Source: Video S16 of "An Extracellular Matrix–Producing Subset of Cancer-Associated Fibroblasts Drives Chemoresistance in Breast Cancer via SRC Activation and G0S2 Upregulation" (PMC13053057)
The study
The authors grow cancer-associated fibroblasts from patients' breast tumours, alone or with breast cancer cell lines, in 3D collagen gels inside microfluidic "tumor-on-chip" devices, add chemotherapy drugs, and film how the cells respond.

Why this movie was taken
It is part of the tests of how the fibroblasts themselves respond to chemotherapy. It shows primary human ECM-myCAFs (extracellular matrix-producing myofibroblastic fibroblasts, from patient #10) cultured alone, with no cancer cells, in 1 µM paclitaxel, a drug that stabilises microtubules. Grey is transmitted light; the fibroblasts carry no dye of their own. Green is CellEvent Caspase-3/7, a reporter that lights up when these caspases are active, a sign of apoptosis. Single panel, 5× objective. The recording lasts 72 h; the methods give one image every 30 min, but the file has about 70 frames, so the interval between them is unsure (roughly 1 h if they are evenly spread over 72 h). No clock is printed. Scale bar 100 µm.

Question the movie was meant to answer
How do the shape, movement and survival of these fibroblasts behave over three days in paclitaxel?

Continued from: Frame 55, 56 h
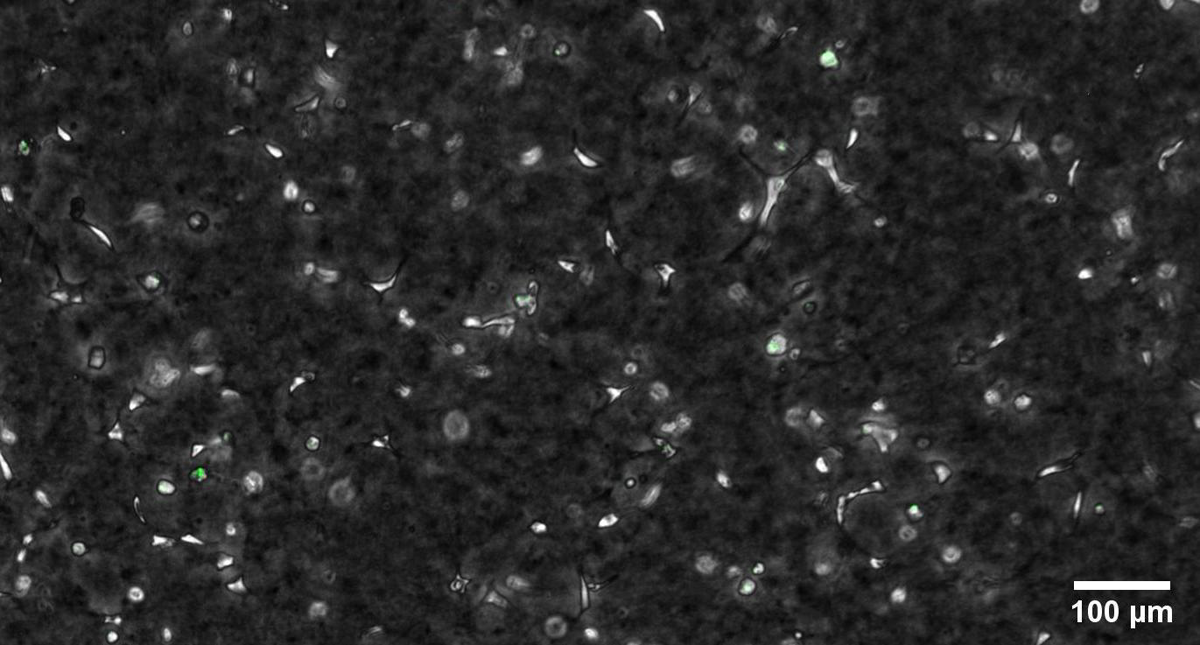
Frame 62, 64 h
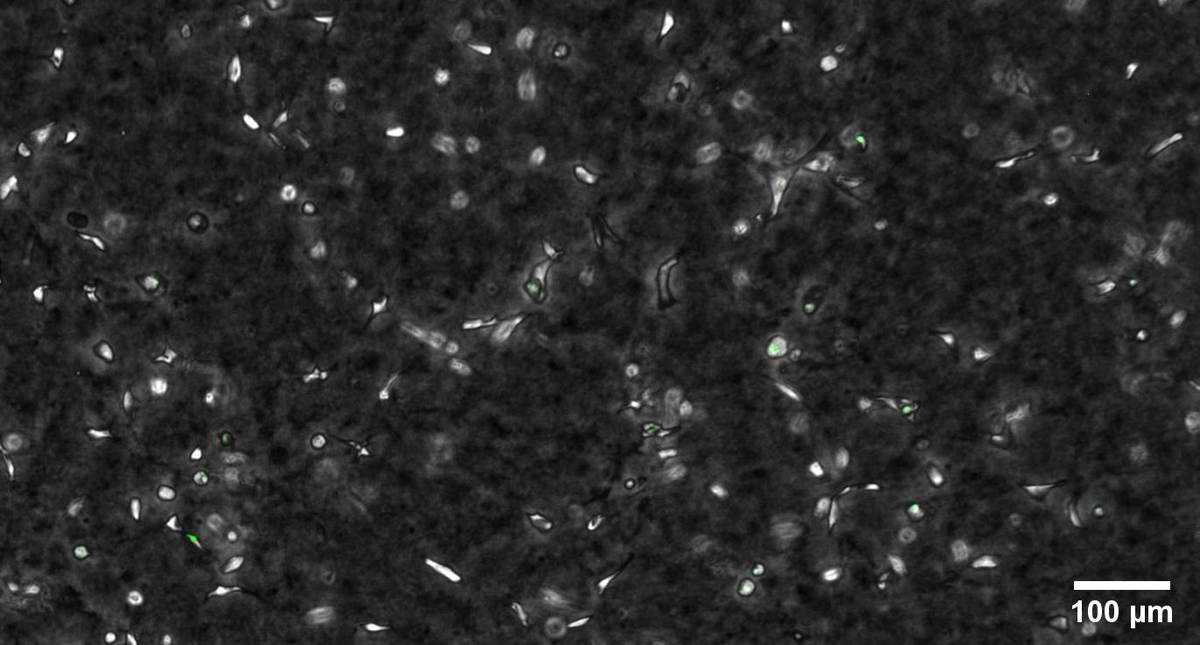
Apoptosis is still sporadic, and one fibroblast now breaks the usual pattern by activating caspase-3/7 while still stretched. In the lower left, a spindle turns weakly positive by 62–63 h and strongly positive at 64 h without rounding. Its adhesions probably still hold, so rounding is not a required prelude to caspase activity. Nearby, the dying cell that I followed from about 40 h is brightest and swollen at 57–58 h, then a dim, speckled remnant by 61 h. The flare near the top right has largely faded by 58 h, although its compact body remains.

At lower right, the survivor holding the caspase-positive body folds over it and carries it roughly 40 µm by 64 h, so the signal travels with a live, reshaping cell. Left of centre, a second survivor stretches along an old remnant and keeps it at its flank. Both fit engulfment or firm attachment of corpses rather than death of the carrier.

Survivors still generate force. Left of centre, another passes through triangular, elongated, star-shaped and compact forms almost in place. Near the lower edge, a branched cell becomes a straight rod by 62–64 h, shifting only about 20 µm. Near the centre, a triangular cell lengthens to about 50 µm and spreads. Protrusion therefore remains possible on day three, probably through actin. Small new caspase signals beside the branched cells in the upper right could be early deaths or fragments.

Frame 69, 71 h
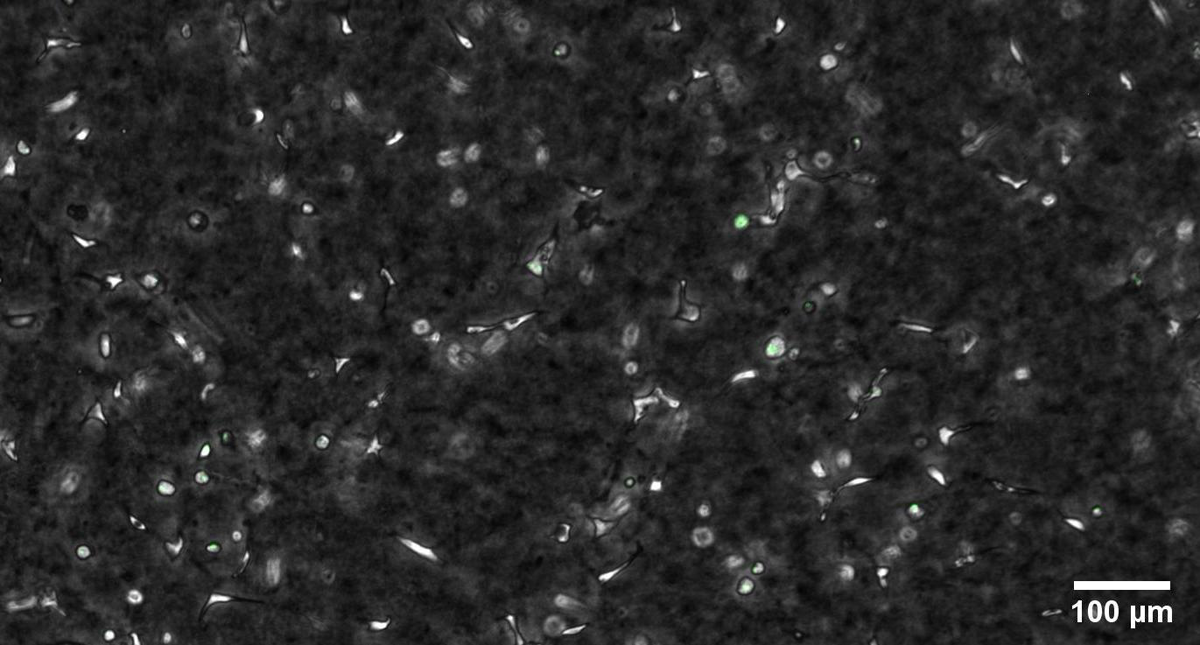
The fibroblasts end day three mostly caspase-negative and still remodelling, with deaths still sporadic. The stretched, caspase-positive spindle in the lower left stays elongated until about 68 h, then is a compact, bright body at 69 h and shrinks and dims by 71 h. Its adhesions probably outlasted caspase activation by hours before failing. Beside the branched cells in the upper right, a round, negative body flares only at 71 h.

Right of centre, the fibroblast that took hold of a caspase-positive body still bears it while spreading at 65–66 h, then becoming slender and branched, shifting roughly 30 µm with the signal. Because the body was positive and separate before contact, attached or engulfed debris explains the signal better than sublethal caspase activity in the carrier; a positive spot need not mean a dying cell. The second carrier, left of centre, also drags its remnant along as it lengthens.

The rod near the lower edge tapers and advances steadily by about 35 µm, so some directed movement persists. Paclitaxel thus probably impairs sustained polarity more than survival: untreated fibroblasts from another patient keep far more elongated cells over three days and show no fewer caspase-positive bodies, but donor and density differ, so drug and culture effects are only partly separated.

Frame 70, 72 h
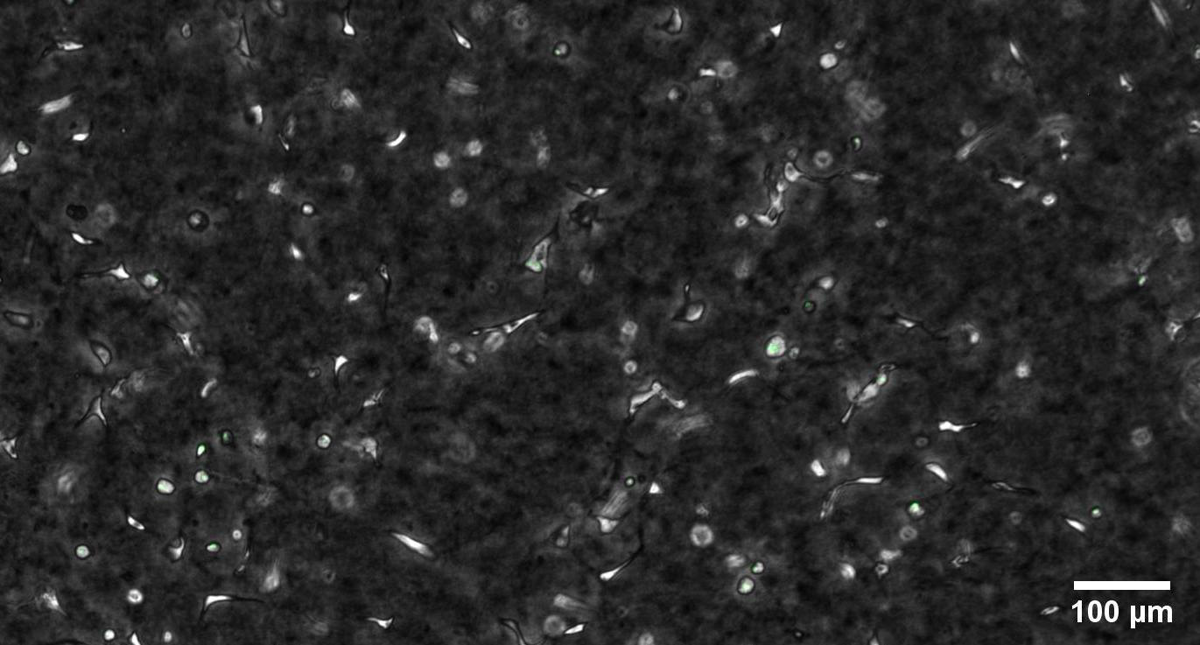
The fibroblasts end the recording as they have spent most of it: mostly caspase-negative, anchored and reshaping within an hour. Right of centre, a straight rod becomes a short body trailing a thin process, while a nearby branched cell flattens and swings its process to a new angle. Further down, another draws out into a longer, bent spindle. Actomyosin and matrix adhesions therefore probably still work after three days.

The round body beside the branched cells in the upper right loses its caspase-3/7 signal within one frame of flaring, probably through membrane failure and reporter leakage. Such brief flares could be missed at this sampling, so visible positives undercount deaths. The fibroblast carrying a positive body instead broadens while the signal stays confined to one spot, which again favours attached or engulfed debris over whole-cell apoptosis; only a membrane marker could show whether the body is inside.

Overall, early loss of length is followed by continual, mostly local remodelling and scattered death. The loss of length is probably a paclitaxel effect, since comparable untreated fibroblasts stay long; the scattered death cannot be credited to the drug, since the untreated culture also accumulates caspase-positive bodies.

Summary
These myofibroblastic fibroblasts hold shape by balancing actomyosin tension against collagen adhesions and microtubule support. Paclitaxel probably disturbs that balance by suppressing microtubule dynamics. At 0 h many cells are spindle-shaped or branched, some reaching about 100 µm. Most of the longest spans are gone by 5 h and shortening continues to about 10 h, too quickly and widely for mitotic failure to be the main cause. The share of clearly elongated cells falls from about 38% to 21–23%, stays there until about 35 h, then climbs to about 31% by 72 h. The later cells are slim but short, apart from a few long processes in the upper right. Movement is mostly reshaping in place, with a few cells travelling roughly 35 µm over several hours.

Caspase-3/7 activation stays scattered. Many dying cells build signal, flare for an hour or two and leave remnants that can persist for days, and some survivors hold and carry these remnants. The 13 h death site already held caspase-positive material at 0 h.

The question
Shape changes most clearly: early collapse, then partial recovery of slenderness without recovery of length. Movement is limited, as expected from 3D collagen work in which 100 nM paclitaxel cut fibrosarcoma-cell displacement strongly [PMC5893312], but it is not abolished. Survival appears substantial: most cells are caspase-negative and many still remodel at 72 h, with deaths peaking singly at 14, 18, 25, 28–30, 33, 58 and 64–71 h. The study's untreated fibroblasts, from another patient and denser, keep their length and networks for 70 h, and undyed fibroblasts shorten in a paclitaxel co-culture but not in an untreated one. Retraction is therefore probably a drug effect. Death is not clearly so, because the untreated culture accumulates at least as many caspase-positive bodies. Donors and display settings differ, brief flares undercount deaths, lasting remnants overcount current ones, and caspase-negative death is invisible.

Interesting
First, early retraction is partly reversible despite continued drug. Cells may adapt by shifting to actin-driven protrusion over stabilised microtubules. I am confident of the shape change and fairly confident that paclitaxel starts it; the adaptation is a guess. Same-donor vehicle controls, drug washout, and live tubulin and actin reporters with myosin inhibition would test it.

Second, death follows different routes: one cell stays round for about 12 h before caspase activation at 53 h, whereas a spindle is strongly positive at 64 h while still stretched. The first could be death in mitotic arrest, which Taxol can cause [PMC9520339], the second death from interphase. The sequences are clear; the cell-cycle reading is a guess. Chromatin and FUCCI reporters would separate them.

Third, survivors seem to handle their dead. The body left by a death at 17–18 h is contacted by a spreading cell at 53 h and then carried to 72 h; another survivor, left of centre, moves with an old remnant in the same way. Fibroblasts can engulf apoptotic cells [PMC5712531], and doing so under paclitaxel would mean their adhesion and actin machinery still work. I am fairly confident of capture, unsure of engulfment. Confocal imaging with membrane and lysosome dyes, plus blocking phosphatidylserine recognition, could distinguish these.

